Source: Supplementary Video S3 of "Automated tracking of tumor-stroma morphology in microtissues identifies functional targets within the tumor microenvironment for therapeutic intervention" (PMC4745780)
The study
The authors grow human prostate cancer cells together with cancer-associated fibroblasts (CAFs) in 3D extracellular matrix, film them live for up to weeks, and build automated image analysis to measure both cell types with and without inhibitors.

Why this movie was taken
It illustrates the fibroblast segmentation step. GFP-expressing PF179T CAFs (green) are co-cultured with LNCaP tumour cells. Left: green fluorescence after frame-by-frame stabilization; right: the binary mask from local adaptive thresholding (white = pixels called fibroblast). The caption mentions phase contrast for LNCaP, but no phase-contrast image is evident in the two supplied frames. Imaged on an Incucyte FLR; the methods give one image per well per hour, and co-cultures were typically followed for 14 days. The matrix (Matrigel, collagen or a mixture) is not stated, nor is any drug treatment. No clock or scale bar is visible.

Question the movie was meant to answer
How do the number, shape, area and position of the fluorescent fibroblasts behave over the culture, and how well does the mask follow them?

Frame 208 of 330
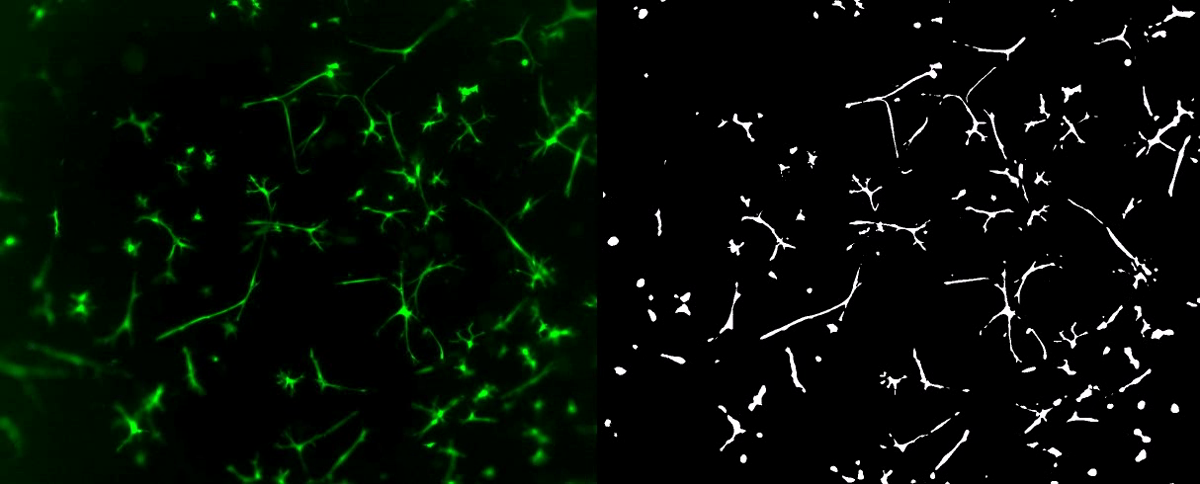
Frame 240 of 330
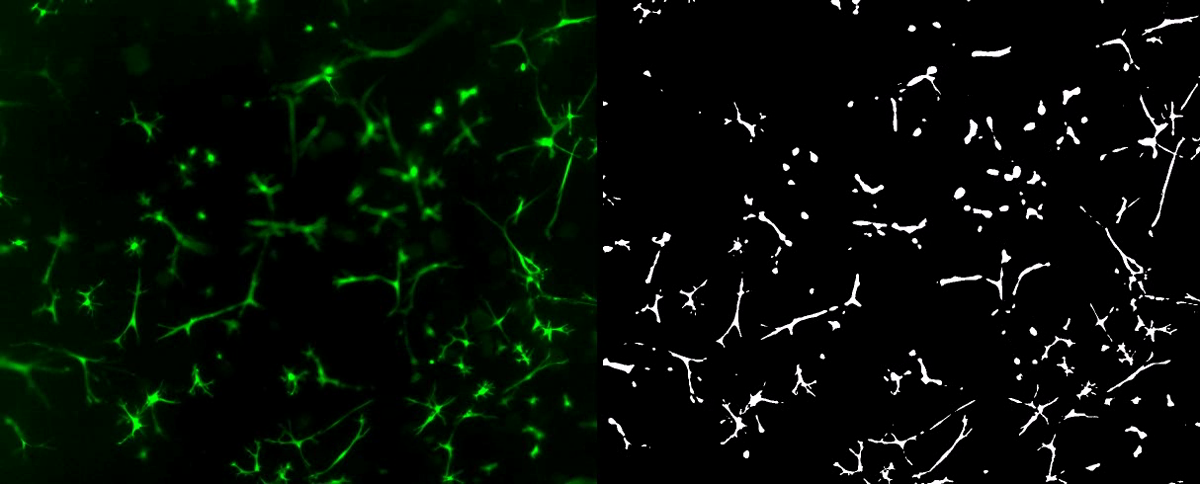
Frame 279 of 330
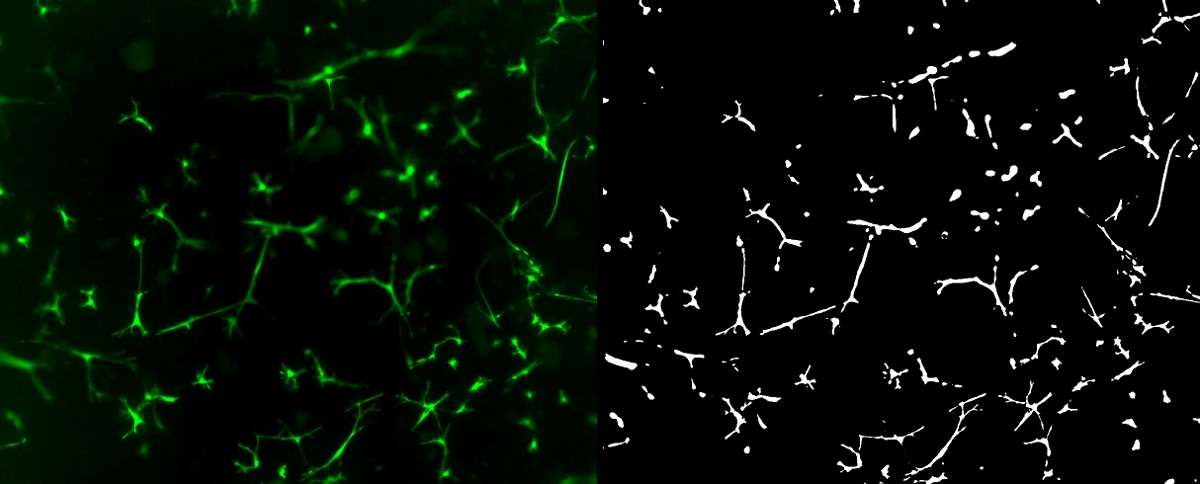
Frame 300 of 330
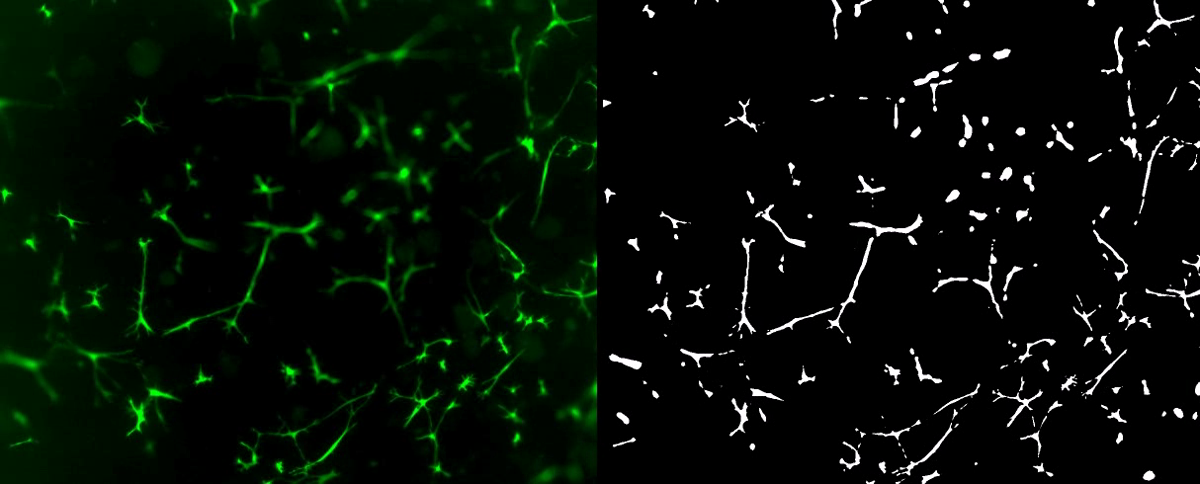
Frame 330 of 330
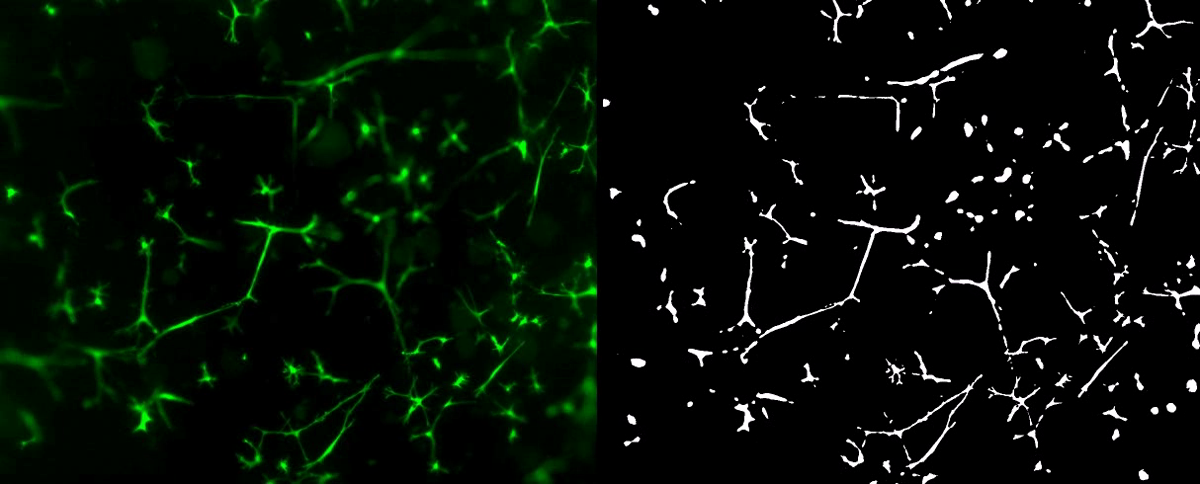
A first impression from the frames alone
A second, late inward drift of the fibroblast network, long after the early one stopped. Seen: from about frame 250, and most clearly between about 283 and 300, the lower-right star, the right-edge spindle and the hub shift together toward the field centre (leftward and slightly up). By eye, the right-edge spindle shifts more than the lower-right star, and the cross-shaped cell shifts least, so this looks like convergence rather than pure translation. New bodies also appear at the right edge around 292-330. The notes describe inward drift only until about frame 80. Inference: the early drift occurred while cells were round and could be gel settling. A late phase with long straight arms in place is what network traction, or organoid-driven matrix remodelling, would predict. Stabilization error between 283 and 292 is the main rival.

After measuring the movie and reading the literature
Fibroblast gel tightens abruptly, perhaps at feeding
In one filmed well the gel holding the fibroblasts shrinks slowly and then tightens abruptly at frame 286, just as a background glow appears that may mark fresh medium; smaller steps accompany four of the five earlier glow rises.

First, what could not be tested: no record dates the feedings, and there is no cell-free gel, serum-free change or myosin inhibitor. One independent culture gives only weak support. The cause below is therefore inferred.

The first reader saw the right side of a fibroblast network move inward late in culture and suspected either traction or registration error. The movement is real convergence. Between frames 286 and 299 the right third moves about 7 px left and the left third 2 px right, fitted far better by strain than by a shift. The paper's stabilization corrects translation only. Video S2 shows the same well unstabilized and has the same strain; phase contrast in S1C, a crop of that well, has it too. Organoids and matrix texture travel with the fibroblasts, so the gel deforms.

The timing differs from the reader's account. The gel contracts from the start, slows, and keeps creeping. At frame 286 area falls 1.44 %, then 0.83 %, decaying over about two frames. Gradual strengthening of a network would not be expected to start in one frame.

The onset coincides with an abrupt green haze. In the main movie 5 of 6 haze rises rank among the 11 strongest contraction frames of 317. The noisier S1C view supports 4 of 6, with the wrong sign at 161. Step size does not follow haze size.

Haze probably marks liquid handling: in an S7 movie it rises at frame 97, when compounds were added after four days. Yet there only 1 of 3 later rises shows a clear step; one rebounds and one is flat. Medium addition is thus not enough, and intervals of 30, 45 and 51 frames are shorter than the stated three to four days. Matrigel and collagen movies show no step at 286, but their feeding times are unknown. Matrigel also shrinks early although its fibroblasts stay round, so early shrinkage need not be traction.

I favour handling-linked contraction of a tensioned gel at 286, at about 60 %. Partial detachment on the right would explain its size and side, and a passive thermal or osmotic response is also open. Serum-stimulated contraction is known (abstract only), and the nearest paper I opened, PMC2764386, describes early cell-driven contraction without refeeding steps in the passages read. What remains new is the coincidence of steps with haze in one well. Figures 2 and 3 of the source were viewed; the supplementary figure pages were not, so absence there is not established.

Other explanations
1. Stabilization error, about 2 %. For: a translation jump at 286-287. Against: correction is translation only and cannot make a gradient; strain is in raw frames.

2. Haze biases tracking, about 3 %. For: same onset frame. Against: displacement stays when haze fades; S7 haze at 169 has no strain; phase channel agrees.

3. Spontaneous traction of the branched network triggers it (first reader), about 10 %. For: slow creep at 213-240 and after 298; haze and step are only correlated. Against: one-frame onset together with haze. Traction may still be the source of stored tension; untested.

4. Partial gel detachment on the right after handling, about 30 %, overlapping with the main explanation. For: right-sided, largest step, blurred bodies enter at lower right. Against: smaller converging steps at earlier haze rises.

5. Passive thermal or osmotic gel response, about 20 %, overlapping with the main explanation. For: immediate; early frames contract in Matrigel too, where CAFs are round (S1A -0.16 to -0.32 % per frame in frames 2-80), so gel shrinkage without spread fibroblasts does occur. Against: no step in S1A at 286, but its feeding time is unknown.

6. Organoid growth, about 2 %. Growth should push outward gradually; late S1A in fact expands (+0.13 to +0.29 % per frame).

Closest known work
Nearest opened: PMC2764386 (opened in passages): fibroblasts contract collagen with simultaneous force and time-lapse; matrix moves toward cells, most strongly in the first hours, then plateaus. Same: cell-driven contraction. Left as new: abrupt steps coinciding with haze rises over two weeks in one CAF-organoid well; their cause is not established.
PMC4745780 (source; opened in passages): same cultures; pulling and density-dependent contraction, no strain time course found.
PMC6498124 (opened, searched for medium exchange and serum): tissue force monitoring; only one methods passage on serum, nothing on refeeding.
Abstract openings only, not opened: PMC1318462 (serum and TGF-beta1 augment gel contraction), PMC6650198 (anchored matrices contract on release), PMC8191289 (LPA-induced contraction), PMC6478854 (far-reaching deformation fields).

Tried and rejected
Global registration showed a step of several px in x at 284-300 but could not separate drift from strain. Long-step tracking overstates early motion, so early rates come from lag-2 tracking. Phase-only tracking in the small S2 panels mostly failed for lack of texture. Two scripts gave no output and were rerun smaller. Green background could not date feeding in S1A-C. The earliest S7 haze (frame 4) was not counted, because the strain there is confounded by settling. Frames 81, 82, 85, 86, 93, 94, 102, 103, 109, 110, 171 and 172 (defocus and recovery) were excluded from the ranking. A claim that every feeding triggers contraction was dropped: S7 and S1C speak against it.

